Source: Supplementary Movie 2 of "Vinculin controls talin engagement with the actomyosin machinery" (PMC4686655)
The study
The authors express normal and altered forms of talin, a protein that links integrins to actin, in cultured cells and measure adhesion size, talin turnover and force on the substrate.

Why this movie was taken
It demonstrates the photoactivation method used to follow talin turnover in focal adhesions. It shows an NIH3T3 mouse fibroblast on fibronectin-coated glass, expressing zyxin-mCherry (red, the adhesion marker) and full-length talin tagged with photoactivatable GFP (green, which becomes fluorescent where a 405-nm laser pulse has switched it on). The white box marks the region targeted by the laser. The inset at top right is a plot of fluorescence intensity. The opening is labelled "Pre-activated"; after activation a clock is printed (min:s). Spinning disk confocal, 60x objective, one image every 10 s for 5 min after activation, played at 5 frames/s. Scale bar 10 µm.

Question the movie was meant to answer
Where does green signal appear after the laser pulse, and how do its intensity and position behave over the next 5 min?

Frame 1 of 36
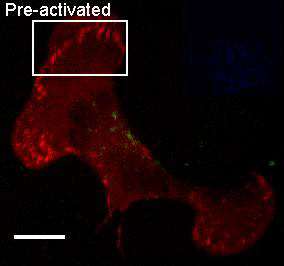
This fibroblast grips fibronectin through focal adhesions, clusters in which integrins span the membrane and talin links their cytoplasmic tails to actin. From other work, myosin pulling stretches talin and exposes sites that bind vinculin, which reinforces the link; zyxin joins adhesions that are under tension. Talin molecules also exchange between adhesions and the cytoplasm, so an adhesion can persist while its parts turn over. Photoactivation will probe that exchange: the pulse marks only the talin present in one region at one moment, and its later loss from adhesions reports how long talin stays bound.

The cell is now spread and polarised into several broad lobes. In the targeted lobe, zyxin marks short, elongated adhesions in an arc just behind the dim leading margin, pointing roughly outward, as expected where actin bundles pull inward on a protruding front. Other lobes carry adhesions too, and thin zyxin-positive strands trailing from the cell body are probably retraction fibres. Talin is presumably already in these adhesions, but its tag is still dark: the boxed adhesions show no clear PA-GFP signal. The few spots over the cell body do not follow the adhesion pattern, and some lie outside the cell, so they are probably autofluorescence or debris.

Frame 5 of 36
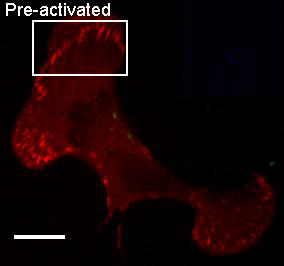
The fibroblast holds its grip almost unchanged before the pulse. The zyxin-marked adhesions in the boxed lobe keep the same arc and outward orientation, and the lobe's side margin neither advances nor retracts measurably, though the label hides part of its leading margin. Unchanged adhesions do not mean unchanged molecules: talin and zyxin may be exchanging all the while, but unmarked exchange is invisible.

The boxed adhesions still show no PA-GFP signal, so imaging light alone has not detectably switched talin on. That gives the experiment a dark baseline against which signal appearing in these adhesions after the pulse can be read as newly activated talin.

The spots over the cell body have weakened while zyxin there shows no matching loss of adhesions. This fits bleaching of autofluorescent material, perhaps in lysosomes, better than talin leaving adhesions, though video compression may exaggerate the fading.

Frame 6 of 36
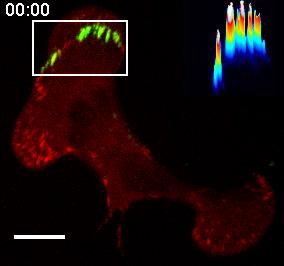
The pulse has switched on talin already held in the targeted adhesions. PA-GFP now fills short, outward-pointing plaques along the zyxin arc, and the intensity plot shows separate peaks over a low floor. This speed fits photoconversion of resident talin, not new recruitment. The cytoplasm between plaques stays dark, probably because talin is far denser in adhesions and the display hides faint signal. In a companion recording of the same talin in another fibroblast, a diffuse glow fills the lamella just after the pulse and largely clears within about a minute, so free activated talin may be present here too.

Zyxin-marked adhesions just behind the box and in the other lobes remain dark, so the mark is spatially confined. A stretch of the arc inside the box also gains little signal, perhaps from uneven illumination or less tagged talin there. These bright plaques set the starting level for measuring talin loss, although the cores of the brightest are clipped. Zyxin in the plaques and in untargeted lobes is essentially unchanged by the pulse.

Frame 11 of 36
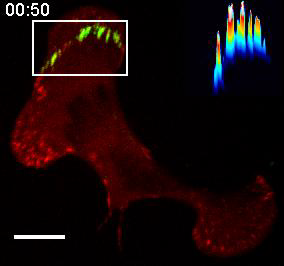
Talin is starting to leave the marked adhesions, but slowly: 50 s after the pulse most plaques keep roughly 80% of their PA-GFP. The plaques keep their positions and outward orientation, while their intensity peaks become somewhat lower and narrower. This fits individual talin molecules unbinding and being replaced by dark ones from the cytoplasm, since zyxin still marks the same arc and the adhesions have not come apart. Released talin probably dilutes too quickly to see, and no PA-GFP builds up in adhesions outside the box.

The loss looks uneven: a slender plaque toward one end of the arc has lost about a third, the flank plaque closer to a seventh. Bleaching alone should dim all plaques by a similar fraction, so talin may be held less firmly in some adhesions, though clipping of the brightest plaques hides part of their loss.

The cell is not standing still around these adhesions. The targeted lobe's flank margin has advanced about 0.3 µm and the far lobe's outer margin about 0.5 µm, so protrusion continues while the marked adhesions stay put.

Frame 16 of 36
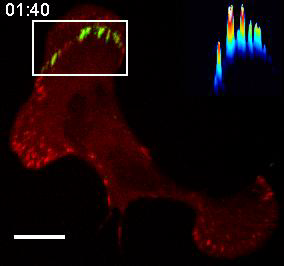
Marked talin keeps leaking out of the adhesions gradually, with no sudden release. By 100 s the larger plaques keep about 50-70% of their PA-GFP, the slender plaque toward one end of the arc least, while small clusters at the crest and at the flank's rear fall faster. The two tallest peaks look steadier, but clipping still hides part of their loss. The unevenness fits site-to-site differences in talin retention better than uniform bleaching alone. Probably talin with more simultaneous links to integrin, actin and vinculin is harder to dislodge, but these frames cannot identify the links.

The plaques stay in place, so the activated talin is not visibly flowing inward with actin. No PA-GFP builds up in other adhesions, as expected if released talin dilutes into a large dark pool.

Meanwhile the cell reshapes around its grip. The targeted lobe's flank margin has now advanced about 0.6 µm beyond its position at the pulse, and the far lobe extends too. The bridge of cytoplasm joining that lobe to the body has begun to thin as one of its concave edges draws in. Zyxin spots also rearrange in the untargeted lobes.

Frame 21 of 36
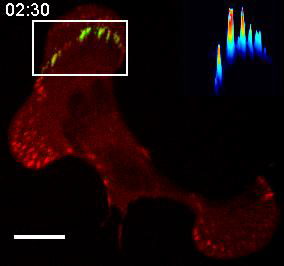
Talin exchange now shows in the strongest adhesions as well as the weaker ones. The two tallest PA-GFP peaks lose most of their saturated caps, and at 150 s the major plaques keep about 40-60% of their starting signal. A substantial talin fraction therefore stays bound for minutes. Bleaching probably contributes little: in a companion movie imaged every 10 s, talin held by constitutively active vinculin keeps about four fifths of its signal for 5 min, although its light dose may differ. Clipping had masked earlier loss from the tallest peaks, so apparent differences between plaques are smaller than the plot suggests.

The flank plaque separates talin turnover from adhesion loss: its PA-GFP has nearly halved while zyxin persists at the same site. The adhesion has probably replaced marked talin with dark molecules. A small cluster at the crest of the arc behaves differently, losing most of its PA-GFP as its zyxin sinks toward the cytoplasmic level, so that adhesion is probably disassembling. The larger plaques still do not slide, and adhesions outside the box gain no PA-GFP.

In the neighbouring untargeted lobe, the margin has crept outward and zyxin plaques are more distinct, consistent with adhesions forming or strengthening behind a slow protrusion. The bridge to the far lobe keeps thinning.

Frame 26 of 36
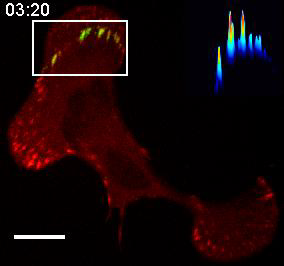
The adhesions keep exchanging their marked talin gradually, and at 200 s every major plaque still holds some, from about a quarter to just under a half of its starting level. The tallest PA-GFP peak resolves into a narrow spike and a lower shoulder. The plaque beneath it shows two close parallel streaks, so two packed adhesions are probably becoming distinguishable as clipping fades.

The flank plaque falls along with the rest, by about a fifth since 150 s; the plaques toward one end of the arc fall by a similar or slightly larger share. Any site-to-site difference in talin retention is therefore modest. Small clusters at the flank's rear have lost nearly all their PA-GFP while their zyxin holds steady, a clear case of adhesions outlasting their marked talin. The crest cluster has lost both.

The marked plaques hold position and no PA-GFP gathers in other adhesions. The margins of the targeted lobe and its neighbours creep farther, zyxin brightens in the neighbouring lobe, and the bridge to the far lobe has narrowed to little more than half its original width.

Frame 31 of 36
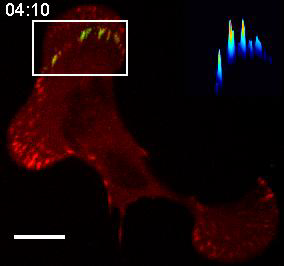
The adhesions keep losing marked talin, and all the major plaques take part while none empties by 250 s; each keeps between about a sixth and a third of its starting PA-GFP. The two tallest peaks are now well below saturation, so their loss can be read directly. Their heights in the plot flicker, but the signal over each whole plaque declines smoothly. This fits slow talin unbinding and replacement by dark molecules, with a smaller contribution from bleaching.

The flank plaque keeps pace, losing about another fifth since 200 s. The spike and shoulder within the tallest peak persist, as expected for neighbouring talin clusters.

Zyxin still marks the fading sites, only slightly weaker than before, and PA-GFP neither slides inward nor gathers in other adhesions. A new zyxin spot is brightening near the side margin of the targeted lobe, beside the end of the arc, with no clear PA-GFP. An adhesion is probably forming there from dark talin, although its talin cannot be seen. In the neighbouring lobe, zyxin plaques are brighter and more elongated than at the pulse, which fits strengthening. The bridge to the far lobe is now about half its original width.

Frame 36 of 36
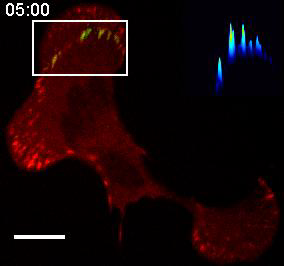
Marked talin keeps leaving the adhesions to the end, yet every major plaque still holds some 300 s after the pulse, about 15-26% of its starting PA-GFP. The loss runs smoothly in the flank plaque and in the arc, halving roughly every 2 min. The slender end plaques fade a little faster than the flank and the tallest plaque, but the gap is small and a hidden display floor could widen it, so differences in talin retention between sites remain unproven.

The marked sites lose only about 15-30% of their zyxin, so adhesion weakening explains a minor part of the PA-GFP loss; replacement by dark talin explains most of it. Bleaching is uncorrected here, so the fading cannot give an exact exchange rate by itself.

PA-GFP stays in its original plaques, neither sliding inward relative to adhesions in the other lobes nor collecting elsewhere. Around these fixed points the cell has changed shape: the targeted lobe's flank margin has advanced about 1.4 µm since the pulse, the new side spot has brightened in zyxin without PA-GFP, and the bridge to the far lobe has shrunk to less than half its starting width. Stable sites, exchanging parts, moving edges.

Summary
This fibroblast holds fibronectin through adhesions in which talin links integrins to actin, and those adhesions can outlast the talin molecules within them. Before the pulse, zyxin marked an arc of outward-pointing adhesions in the targeted lobe, with no clear PA-GFP signal. At 00:00, PA-GFP appeared in these plaques, marking talin already bound there. The marked pool then declined smoothly: most plaques kept about 80% at 00:50, about 40-60% at 02:30 and 15-26% at 05:00, a halving roughly every 2 min.

Zyxin persisted at the major fading sites, only about 15-30% weaker by the end, so exchange with dark talin explains most of the loss. One small crest cluster lost zyxin as well and probably disassembled. Bleaching probably adds little, since talin held by constitutively active vinculin keeps about four fifths of its signal over 5 min in a companion movie. Released talin was not seen, presumably because it diluted into the cytoplasm. Meanwhile the cell reshaped: the targeted lobe's flank margin advanced about 1.4 µm, both other lobes extended, and the bridge to the far lobe thinned to less than half its width. The cell kept its grip while remodelling its edges.

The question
PA-GFP appears in the zyxin-marked adhesions inside the targeted region, with little between them and no clear signal in adhesions elsewhere (frame 6, against the dark baseline in frames 1 and 5). Over 5 min it fades gradually in every major plaque without emptying any (frames 11–36); a few small clusters lose nearly all of it by 03:20. It stays in place, without inward sliding relative to other adhesions or accumulation elsewhere.

The movie answers clearly where the signal appears and whether it moves. The fading is also plain, at about 2 min per halving, but early clipping, an uncertain display floor and uncorrected bleaching prevent an exact exchange rate or stable fraction from one cell.

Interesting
A zyxin spot brightens from about 03:00 near the targeted lobe's side margin, beside the arc, and lacks clear PA-GFP at 05:00. New adhesions may form from dark cytoplasmic talin rather than talin handed over from older plaques. I am fairly sure of the pattern, less of the cause. Marking older and newer adhesions separately, with a total-talin label, would test this.

Two kinds of small adhesion part ways: clusters at the flank's rear lose nearly all marked talin while zyxin holds steady, whereas the crest cluster loses both. Exchange and disassembly may thus run side by side in one arc. Confidence is moderate, because these clusters are only a few pixels wide. A total-talin label imaged with the photoactivated pool would separate them.

The neighbouring lobe's margin advances while its zyxin plaques brighten, elongate and align, and the bridge to the far lobe thins at the same time. Tension between lobes extending in different directions might mature adhesions and thin the bridge. I am sure of both changes, not of the link. Traction maps with actin imaging before and after myosin inhibition would test it.

